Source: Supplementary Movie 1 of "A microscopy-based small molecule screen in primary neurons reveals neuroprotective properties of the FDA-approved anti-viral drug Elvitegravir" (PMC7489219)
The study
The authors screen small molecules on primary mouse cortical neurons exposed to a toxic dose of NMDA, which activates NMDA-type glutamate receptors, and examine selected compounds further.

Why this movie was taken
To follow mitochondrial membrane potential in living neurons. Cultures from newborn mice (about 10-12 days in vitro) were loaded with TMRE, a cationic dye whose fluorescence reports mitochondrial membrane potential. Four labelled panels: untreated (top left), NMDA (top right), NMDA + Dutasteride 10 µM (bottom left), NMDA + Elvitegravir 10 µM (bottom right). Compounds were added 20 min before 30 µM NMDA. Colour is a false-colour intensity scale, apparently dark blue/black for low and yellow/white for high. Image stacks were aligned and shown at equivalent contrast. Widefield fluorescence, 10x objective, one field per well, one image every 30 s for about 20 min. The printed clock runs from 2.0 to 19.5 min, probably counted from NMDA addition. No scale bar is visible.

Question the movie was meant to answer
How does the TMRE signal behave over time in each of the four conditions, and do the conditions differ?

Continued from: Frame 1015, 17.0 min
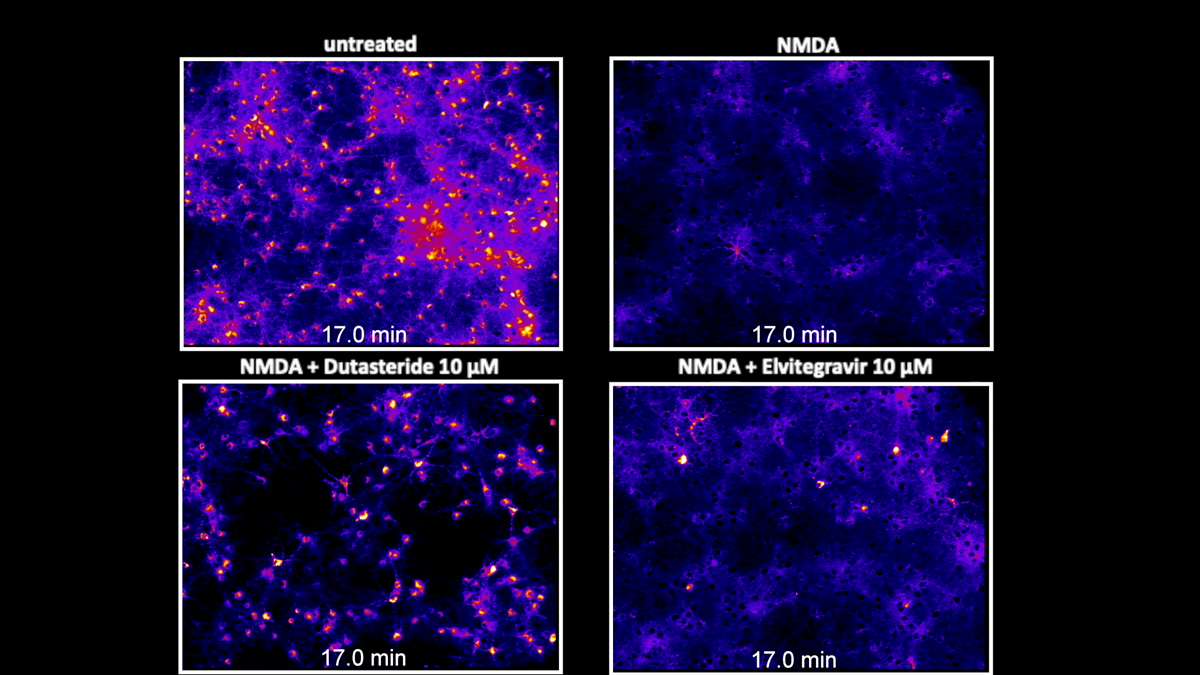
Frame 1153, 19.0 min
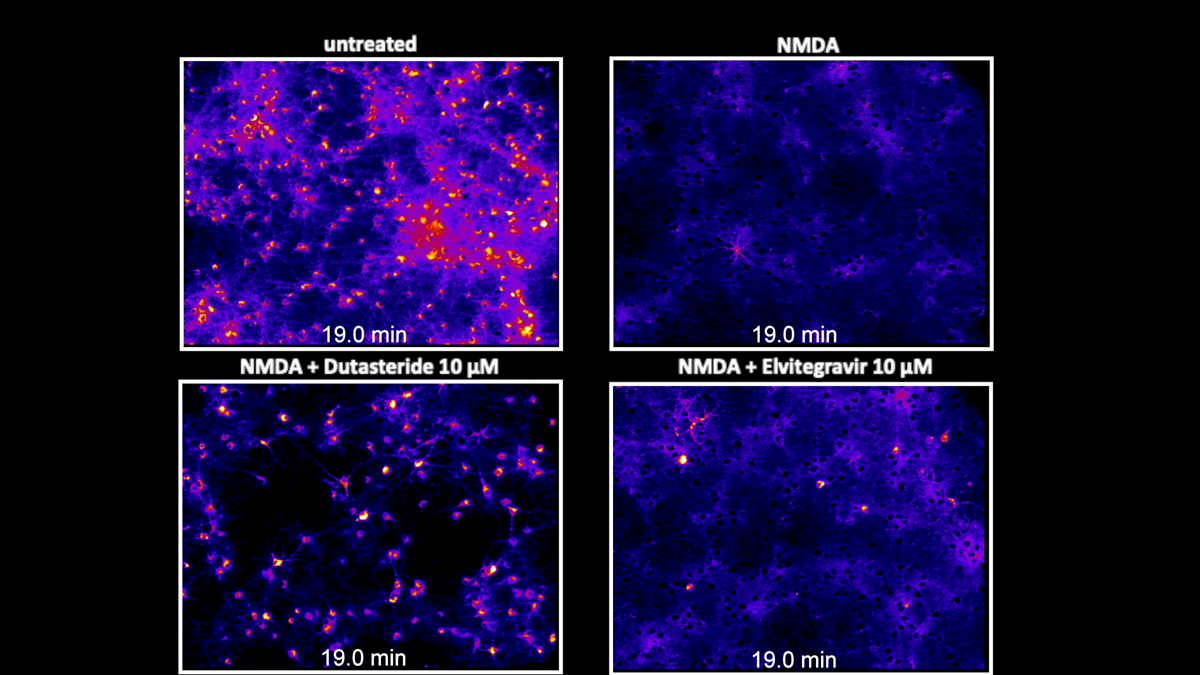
Neurons given NMDA plus dutasteride keep losing mitochondrial dye: over these two minutes about a third of somata weaken, along the edges of the cell-poor gaps and within clusters, and just over half are now below half their starting signal. The outcome is divided rather than evenly graded. Many cells have faded almost completely, while others hold strong caps, rings and dotted processes. Cells therefore seem to fail individually once ion load exceeds their reserve, as with elvitegravir but later and in fewer cells.

Neurons given elvitegravir are nearly discharged. Several of the last intense somata fade, but the dye-rich processes hold their signal. One resistant soma changes from a crescent to a rounder, more filled shape without dimming, perhaps releasing dye or rounding up.

Neurons given NMDA alone stay near their floor, apart from the star-shaped cell, and untreated neurons hold steady. The faint mesh left with NMDA alone or elvitegravir brightens slightly instead of fading, so it probably belongs to cells that are still polarised. The order is consistent: NMDA alone loses signal first, elvitegravir later, dutasteride least.

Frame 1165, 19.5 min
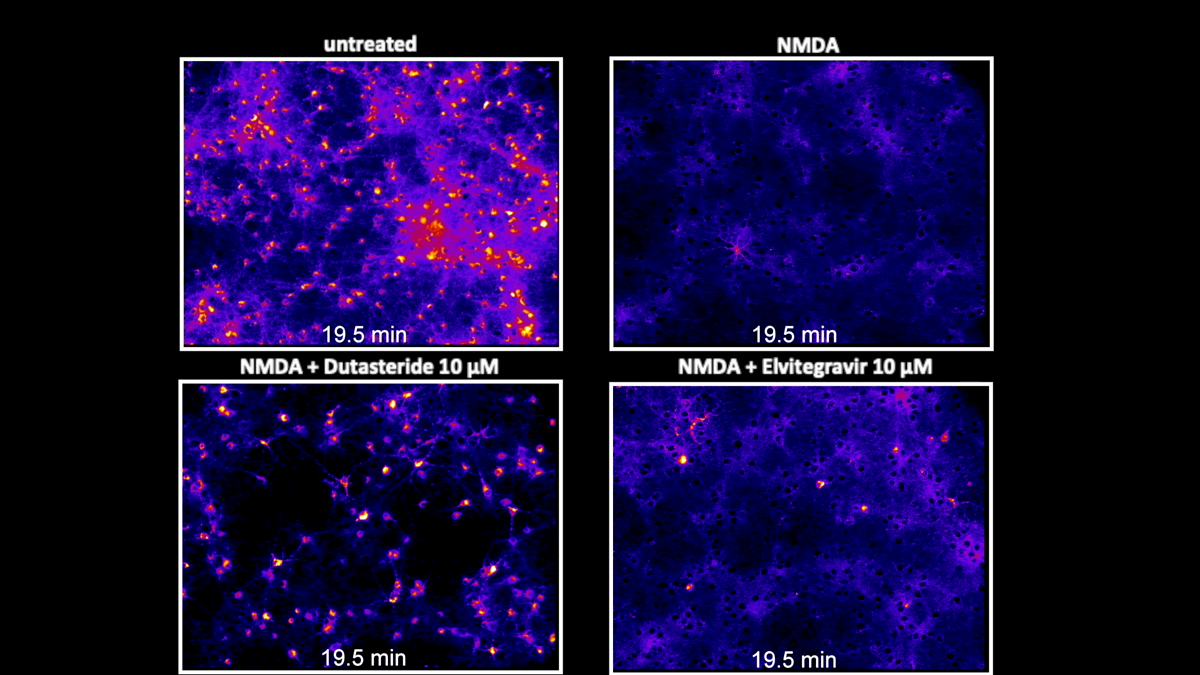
Neurons barely change over this last 30 s step, so each culture ends close to where the losses had brought it. With dutasteride, a little under half of the somata keep at least half their starting TMRE, many as rings or caps, and the dotted processes persist, which suggests that these cells' mitochondria are still charged; a few more cells dim slightly. With elvitegravir, about ten strong somata and the dye-rich processes stand out above a faint mesh. Neurons given NMDA alone stay near their floor, with the star-shaped cell still faintly labelled, and untreated neurons keep their network.

The movie thus shows early loss with NMDA alone, a delayed but almost complete loss after brightening with elvitegravir, and a later, staggered loss in about half of the cells with dutasteride. Weaker receptor-driven ion entry or tougher mitochondria could each explain this, and TMRE cannot choose between them or show which cells will die. The dutasteride culture is also sparser. Within it, crowded and isolated cells failed at similar times, but with one field per well a density effect between wells remains possible.

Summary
Neurons keep their mitochondria negative inside by respiratory proton pumping, which powers ATP synthesis and concentrates TMRE. In other work, NMDA receptors admit Ca2+ and Na+, and mitochondrial Ca2+ uptake plus pump demand erode this potential. At 2.0 min all four cultures show perinuclear rings and a neurite mesh.

With NMDA alone, the mesh drops within 30 s while many somata briefly brighten; somata then fade from about 3.5 min, the typical soma is at half its starting signal by about 5 min, and little remains at 9.0 min. With elvitegravir, nearly all somata brighten in small steps from about 3 min as the mesh thins and nuclei fill; half the cells have lost half their signal by 10.5 min, and about ten strong somata remain at 19.5 min. With dutasteride, somata brighten weakly and later, the mesh thins from about 7 min, single cells dim from 8–9 min, and loss spreads: a quarter of somata are below half their start at 14 min and 55% at 19.5 min, while about a third keep at least four fifths. Untreated somata keep their signal to the end, although haze rises by about a seventh and rings soften.

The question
The conditions clearly differ in these fields. Untreated cells keep strong TMRE to 19.5 min. NMDA alone loses it first, elvitegravir delays the loss by about five minutes, and dutasteride delays it longest and leaves the most signal of the NMDA-treated wells, but does not prevent it. The drug-treated cells pass through the same kind of sequence as each other, brightening then fading, at different times.

The movie answers the question partly. One field per well, with a sparser dutasteride culture, gives no measure of reproducibility. TMRE also responds to plasma-membrane potential, so the delay could reflect less ion entry or sturdier mitochondria. Survival is not shown.

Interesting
1. Somata brighten before fading: almost all with elvitegravir, about three quarters with dutasteride, and many briefly in NMDA alone. With either drug, nuclei fill around the peak. Released, quenched dye fits this best, and quenched dye in cortical neurons gave a similar transient at mitochondrial depolarisation, followed by escape from the cell (PMC9313431). Rounding of somata could contribute. The sequence is clear; dequenching is probable. Repeat at low, non-quenching TMRE with a plasma-membrane potential dye, adding FCCP (an uncoupler) at the end.

2. After NMDA alone or elvitegravir, soma-sized dark spots lie in a persistent faint mesh that brightens slightly late on, and a star-shaped cell or dye-rich processes stay labelled. Emptied neurons may sit over glia whose mitochondria remain charged; in cultured astrocytes 100 µM NMDA gave no Ca2+ response (PMC4425671). I am moderately confident about differing resistance but not about identity. Stain the same field for GFAP and MAP2 afterwards.

3. Adjacent neurons in drug-treated wells begin to fail minutes apart, yet each then fades over about two to three minutes. Dye escape may set that common pace, while receptor number, Ca2+ clearance or respiratory reserve could set the start. The asynchrony is clear; its basis is a guess. Track single cells with a Ca2+ indicator and TMRE, with and without MK-801, an NMDA receptor blocker, or cyclosporin A, a pore inhibitor.

